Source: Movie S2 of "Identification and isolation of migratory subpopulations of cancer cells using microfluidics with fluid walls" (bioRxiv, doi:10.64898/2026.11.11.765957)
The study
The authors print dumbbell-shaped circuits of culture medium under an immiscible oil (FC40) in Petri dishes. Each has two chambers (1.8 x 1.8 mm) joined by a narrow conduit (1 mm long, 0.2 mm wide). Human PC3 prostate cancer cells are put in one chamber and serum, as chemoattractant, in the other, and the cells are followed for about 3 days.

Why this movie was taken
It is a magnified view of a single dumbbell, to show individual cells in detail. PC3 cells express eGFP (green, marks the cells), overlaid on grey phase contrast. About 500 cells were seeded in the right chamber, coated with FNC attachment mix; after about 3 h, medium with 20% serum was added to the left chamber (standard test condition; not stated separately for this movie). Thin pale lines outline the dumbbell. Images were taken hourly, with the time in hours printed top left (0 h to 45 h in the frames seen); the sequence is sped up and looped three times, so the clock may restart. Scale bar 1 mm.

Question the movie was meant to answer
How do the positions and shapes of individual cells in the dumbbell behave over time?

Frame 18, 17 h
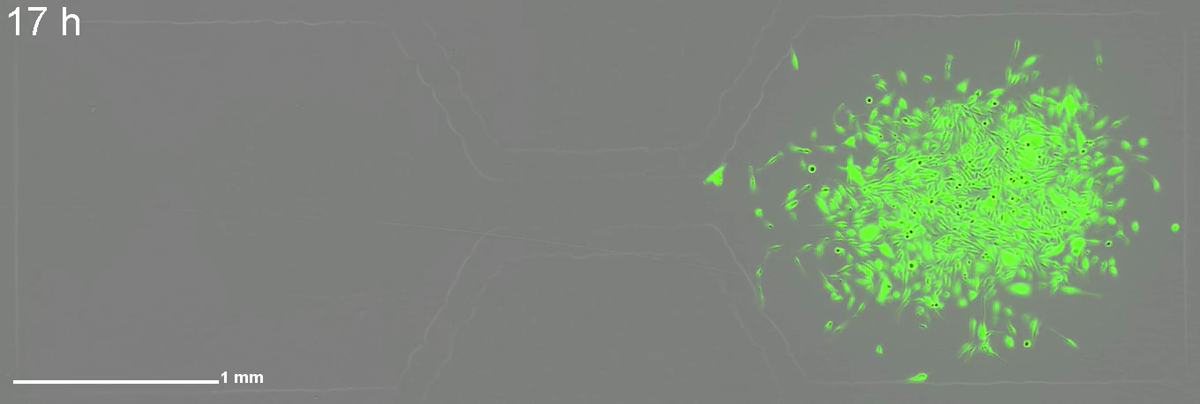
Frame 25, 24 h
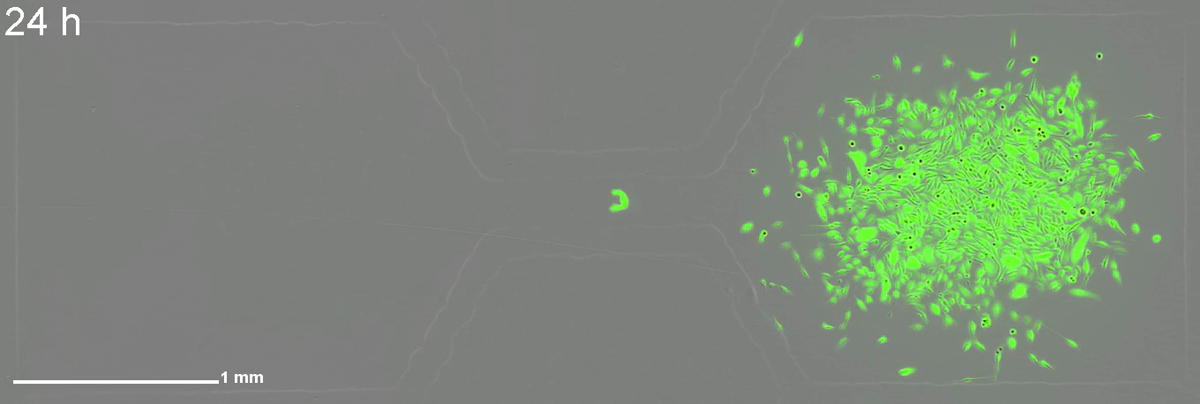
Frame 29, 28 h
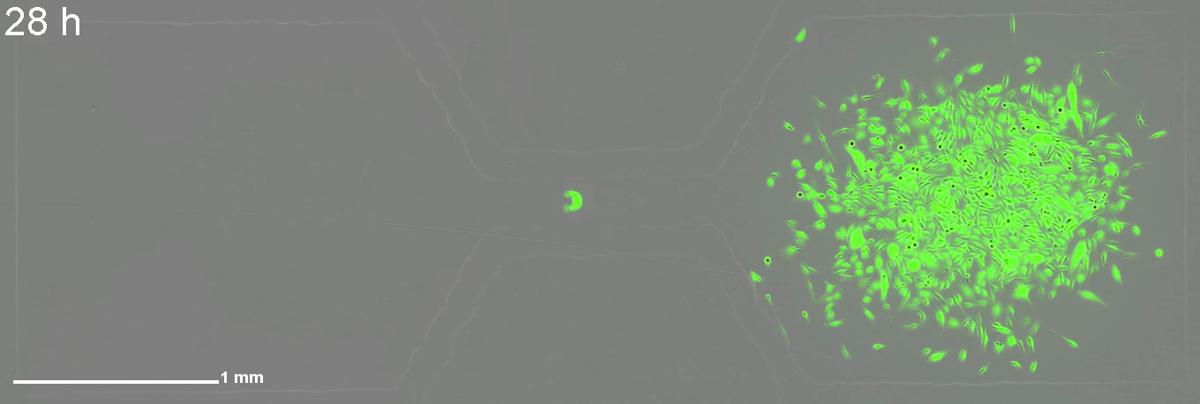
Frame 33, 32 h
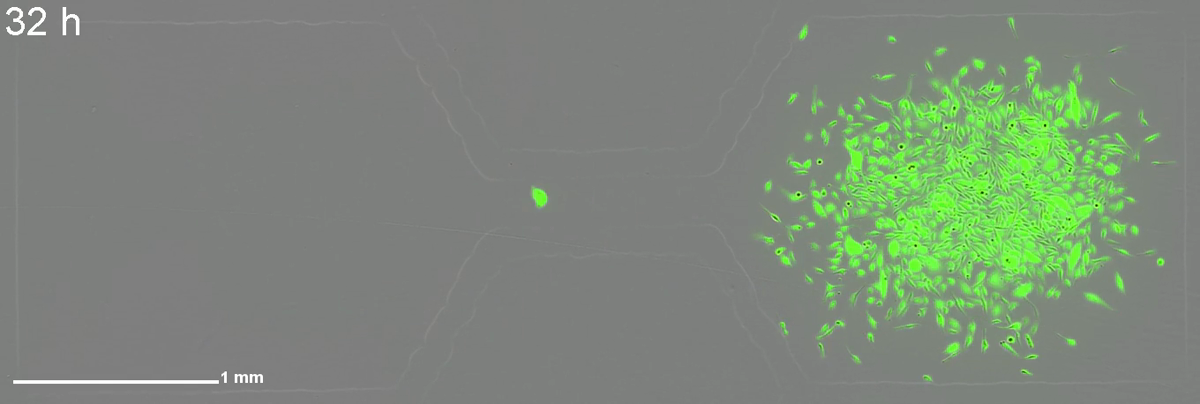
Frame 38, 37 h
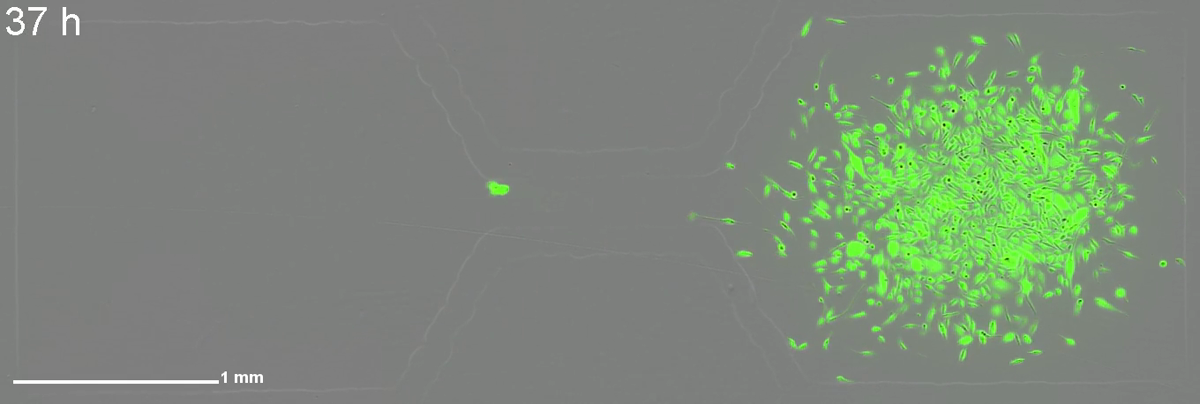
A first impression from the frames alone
Inverted crescent: the concave side faces the direction of travel. Seen: from about 21 h to 31 h the pioneer keeps a C-shaped eGFP body whose open side faces serum while it advances at up to about 65-70 µm/h. Established: the classic crescent-shaped crawler, the fish keratocyte, leads with its convex edge. Inference: either two lateral arms lead, or a very thin lamella with too little cytosolic eGFP fills the notch, so the true front is hidden. The shape lasts about 10 h, so it is a stable migration mode and not a brief fluctuation.

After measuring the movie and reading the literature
Large cancer cell glides with hollow side forward
One large prostate cancer cell crossed a narrow liquid channel for about ten hours as a green C whose open side faced forward, and one other cell briefly showed a looser version, but the movie cannot show whether a very thin sheet of cell fills the opening.

What could not be tested comes first: no membrane, actin or nuclear label exists, and the compressed phase image cannot show a thin lamella reliably. The shape described here is that of the bright cytoplasm.

The first reader saw a large cell cross the conduit as a green C with its open side toward serum. That is right. In frames 22-32 the body has a forward notch in 11 of 11 frames and a rear notch in none, at three thresholds. The notch is 49 um deep at first and 10 um at the end. The cell moved about 550 um meanwhile, so this is not debris or a single odd frame. It begins as a forked front at frame 21 and ends as a compact body at frame 33.

It is an episode, not the cell's usual way of moving. The next 20 frames show a notch in one, and only slightly. A weaker forward concavity returns in 6 of 7 frames (53-59) in the left chamber, and once the cell stalls there is no preferred side.

One other cell repeats it loosely. The slow large cell of Movie S6 has a forward concavity in 7 of 7 frames (27-33) but in 3 of 7 at a stricter threshold, with two or three thin, changing arms; it then has none for 26 frames. A smaller leader in S3 never scored one in 24 frames, and four other leaders in S1 showed no lasting C by eye. A still larger cell stuck at a conduit mouth shows concavities on either side. Size and confinement are therefore not shown to be causes.

What fills the notch is open. Green there is slightly above that ahead of the tips, which leans towards faint cytoplasm, but spread from two saturated arms would do the same. Fig. 4Bii shows dim skirts on migrated cells. The estimated 1.3 um film may press on cells; untested.

The paper shows the movies and mentions lamellipodium-like filaments in the direction of movement, but I found no description or plot of the C in Figs 1 and 3-6, Figs S5 and S7 or the text searched. The nearest opened papers describe neutrophils with fronts split by a fork and concave epithelial fronts. What is left as new is one lone PC3 cell holding a forward-open arc for about ten hours. A membrane label with images every few minutes would decide it.

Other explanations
(1) Hidden lamella bridging the tips, so the true front is straight or convex: about 50% (this and rival 2 are versions of the best explanation; they differ in what fills the notch). For: slightly raised notch green; dim skirts in Fig. 4Bii. Against: no phase edge seen, though the compressed phase could not show one reliably. (2) Truly concave free edge between two arms: about 25%. For: such edges are known at epithelial colony fronts. Against: no membrane, actin or adhesion label; the raised notch green. (3) Moulding by the oil-medium interface, contributory: about 25%, untested. For: estimated film 1.3 um, lower than the cell, and the authors expect deformation. Against: other cells in conduits are compact or spindle-shaped; the same cell crosses the rest of its conduit without a notch, and a weaker notch returns in the left chamber. (4) Two touching cells or a late division: about 5%. Against: one connected body throughout, compact at frame 33; no nuclear label. (5) Droplet or debris in the notch: about 5%; nothing refractile seen. (6) Display artefact making the C: under 3%; threshold-independent over 11 positions.

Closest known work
Nearest opened: PMC10150694: HL60 cells with fronts split by a forked channel keep two committed fronts until stretching makes one retract. Same: coexisting fronts in a single cell. Differs: fork imposed, one front loses; here no obstacle is visible, the arms run parallel and the notch fills. PMC10482382 (opened): concave fronts form contractile actin cables, convex fronts crawl. Same: an advancing concave front. Differs: MDCK colony edges and a model, not a lone cell gliding for hours. PMC6799977 (opened): keratocyte-like fan cells with near-constant shape and straight motion. Differs: broad front, no forward notch in the passages read. PMC4484447 (opened): PC3 lamellipodia after serum. Same: cell line, serum. Differs: protrusions non-directional or turning. PMC12527913 and PMC4619082: abstracts only. All were read as passages, not in full. What is left as new: a single PC3 cell carrying a forward-open bright arc for about ten hours (n = 1, plus one looser case). Ten keyword searches are a weak test of absence.

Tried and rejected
Cell-aligned averaging to find a lamella in phase: only codec ringing and halo, and no known thin lamella as positive control, so not evidence of absence. Halo comparison of notch, tips, sides and rear: notch slightly brighter, inconclusive. Link to large size: dropped; only two cells show it, and a larger one shows no front preference. Link to the conduit: not supported; the same cell loses the notch inside or leaving the conduit and a weaker one returns in the left chamber. Notch sets speed: dropped, since the cell was as fast before it. Convex-hull offset replaced by direct front and rear depth. S1 copies not counted as repeats. S5 not opened, since it is S4 with tracks.

